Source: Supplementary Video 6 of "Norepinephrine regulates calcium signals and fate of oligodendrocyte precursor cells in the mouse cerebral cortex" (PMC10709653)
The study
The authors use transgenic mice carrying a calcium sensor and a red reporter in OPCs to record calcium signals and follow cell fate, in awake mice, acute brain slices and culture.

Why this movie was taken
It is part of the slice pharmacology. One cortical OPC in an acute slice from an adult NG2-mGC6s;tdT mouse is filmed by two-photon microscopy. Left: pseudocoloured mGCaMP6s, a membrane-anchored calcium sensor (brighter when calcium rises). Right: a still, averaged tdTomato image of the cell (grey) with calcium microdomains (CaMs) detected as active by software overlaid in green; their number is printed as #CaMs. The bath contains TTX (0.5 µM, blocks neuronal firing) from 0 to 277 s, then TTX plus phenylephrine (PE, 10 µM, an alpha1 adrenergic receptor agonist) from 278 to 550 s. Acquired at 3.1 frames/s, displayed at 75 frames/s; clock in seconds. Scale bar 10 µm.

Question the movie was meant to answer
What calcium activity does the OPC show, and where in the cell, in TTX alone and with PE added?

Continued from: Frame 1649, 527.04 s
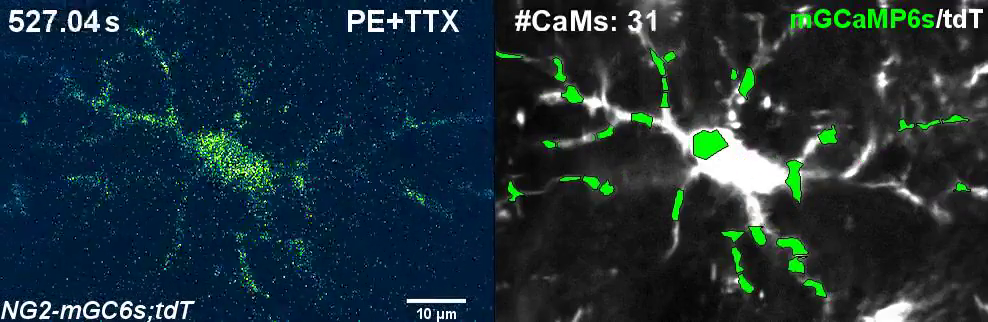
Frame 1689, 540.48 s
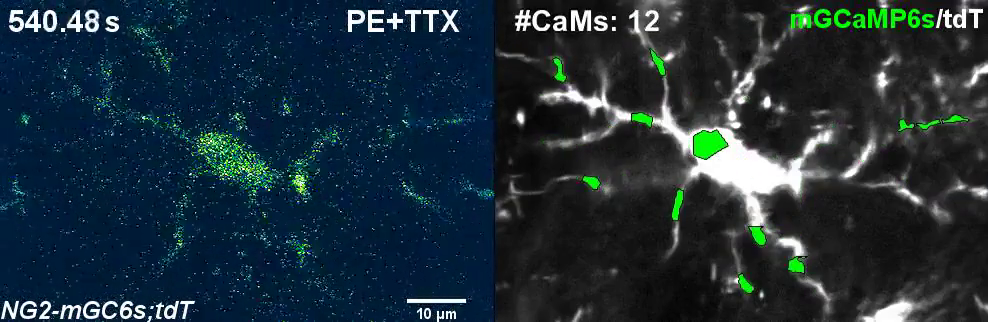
The OPC's branches keep firing in turn, although the count drops steadily from 31 to 19 by 537 s, then to 12 by 540 s. Some branches do fall quiet: the side branch off the main process, the beaded process and the descending twig fade, and the climbing branch dims by 538 s. But the far-side process, nearly at rest at 521 s, fires a strong burst. Raw mGCaMP6s rises in its middle at 527-530 s, then toward its lower tip, and the sites beyond at the far edge follow by 532-534 s. This outward burst goes almost entirely unscored. Averaged over all processes, raw mGCaMP6s barely changes, so the fall in count exaggerates the quietening and is probably largely a detection effect near the recording's end.

The soma is close to its TTX level, though one domain is still scored at the end facing the main process. Raw mGCaMP6s in the stub at the opposite pole climbs from about 525 s and is strong at 540 s, with no somatic rise, favouring local release or influx; its domain, too, is no longer scored. The extension beyond the outer curved branch remains active. With PE still present, the response has become one of separate branches around a resting soma.

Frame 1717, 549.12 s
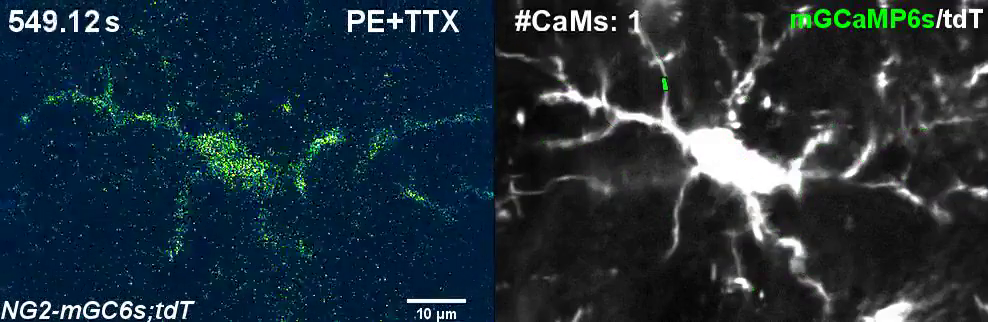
The OPC is still signalling as the recording ends, although the count falls from 12 to 1. The last somatic domain is lost by 543 s, when raw somatic mGCaMP6s is already back at its TTX level. The thin extension at the pole facing away from the main process loses its domains one after another, yet its raw signal is at least as strong at 549 s as at 540 s, and the far-side process also stays well above rest. The collapse in count therefore probably reflects event detection failing near the end of the trace.

At the same pole a burst moves outward: the stub is bright at 540-541 s, and the inner curved branch, about 10 µm away, brightens at about 544 s and stays bright as the stub dims. This reverses the order of the burst at 472-477 s, so release probably starts at different sites in successive bursts. On the other side of the cell the climbing branch flares at 540-544 s, and the main process brightens first near that branch at 543 s and then toward its tip by 545 s before the climbing branch fades. With PE still present, alpha1-evoked branch activity has outlasted the somatic response; whether the branches return to their TTX baseline is not shown.

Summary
The OPC signals in independently active branches, and alpha1 stimulation turns rare local calcium events into repeated activity across most of the cell. In TTX (0-277 s), one to three microdomains were active at a time at scattered process sites, mainly at 21-37, 53-89 and 232-268 s, while the soma stayed steady. About 15 s after PE was marked, the outer main process responded, giving 19 microdomains by 310 s. Other branches followed. At 348-354 s a calcium front passed from the stub at one pole and the descending process through the soma into the main process. The count peaked at 59 at 391 s. Somatic calcium stayed at its peak until about 420 s, was still about 80% at 452 s, fell to about half by 473 s and was near its TTX level from about 510 s. Branches cleared calcium and fired again at different times, and several were still bright at 549 s. Gq-IP3 store release probably drives the response, with store-operated influx perhaps prolonging it; the movie tests neither. Microdomain counts follow the raw signal only loosely: they lag behind its fall at 485-510 s and collapse to 1 at the end while branches are still bright, probably a detection effect.

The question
The movie clearly shows what activity occurred and where in this cell. In TTX, the OPC made sparse events confined to processes, lasting from seconds to about 35 s. With PE, activity began in outer processes (290-310 s), spread through much of the arbor, and included the soma from about 350 s; the frames at 310, 352, 362 and 484 s show this best. By the last 40 s only branches were clearly active. It answers only partly whether PE caused the change through the OPC's own alpha1 receptors. The timing and size support a PE effect, but this is one cell without a vehicle control, antagonist or washout, and astrocytes could relay the signal. In the study's culture movie, OPCs also respond to PE with no astrocyte evident in the field, which favours a direct action without proving it here.

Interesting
First, the soma responded about a minute after the first branches, and then within about 2 s, when a front arrived from converging branches. Later bursts that reached the same stub, at 477 and 540 s, did not reignite it. Somatic release may need a higher IP3 threshold or input from several branches, and may become refractory, letting the soma respond to strong or prolonged noradrenaline signals. The delay and the front are clear; the threshold is a guess. Graded IP3 uncaging in the soma or single branches could test it.

Second, branches recovered and refired with PE still present, and direction could change: the inner curved branch led the stub by about 5 s at 472-477 s, whereas the stub led that branch by about 5 s at 539-544 s. Initiation sites may shift as stores and IP3 receptors recover. In cultured human OPCs, other Gq agonists evoke oscillating release and store-operated entry (PMC9007940). I am fairly confident of the order, less of the cause. Faster imaging with an ER calcium sensor and SERCA or store-operated channel blockers would help.

Third, one side-branch site was active for about 35 s in TTX (232-267 s) while distant branches fired briefly, suggesting slow local signals independent of spikes. The rise is clear once averaged; whether the overlap reflects a shared trigger is uncertain. Longer TTX recordings with transmitter-receptor blockers or OPC-specific IP3-receptor deletion could test this.

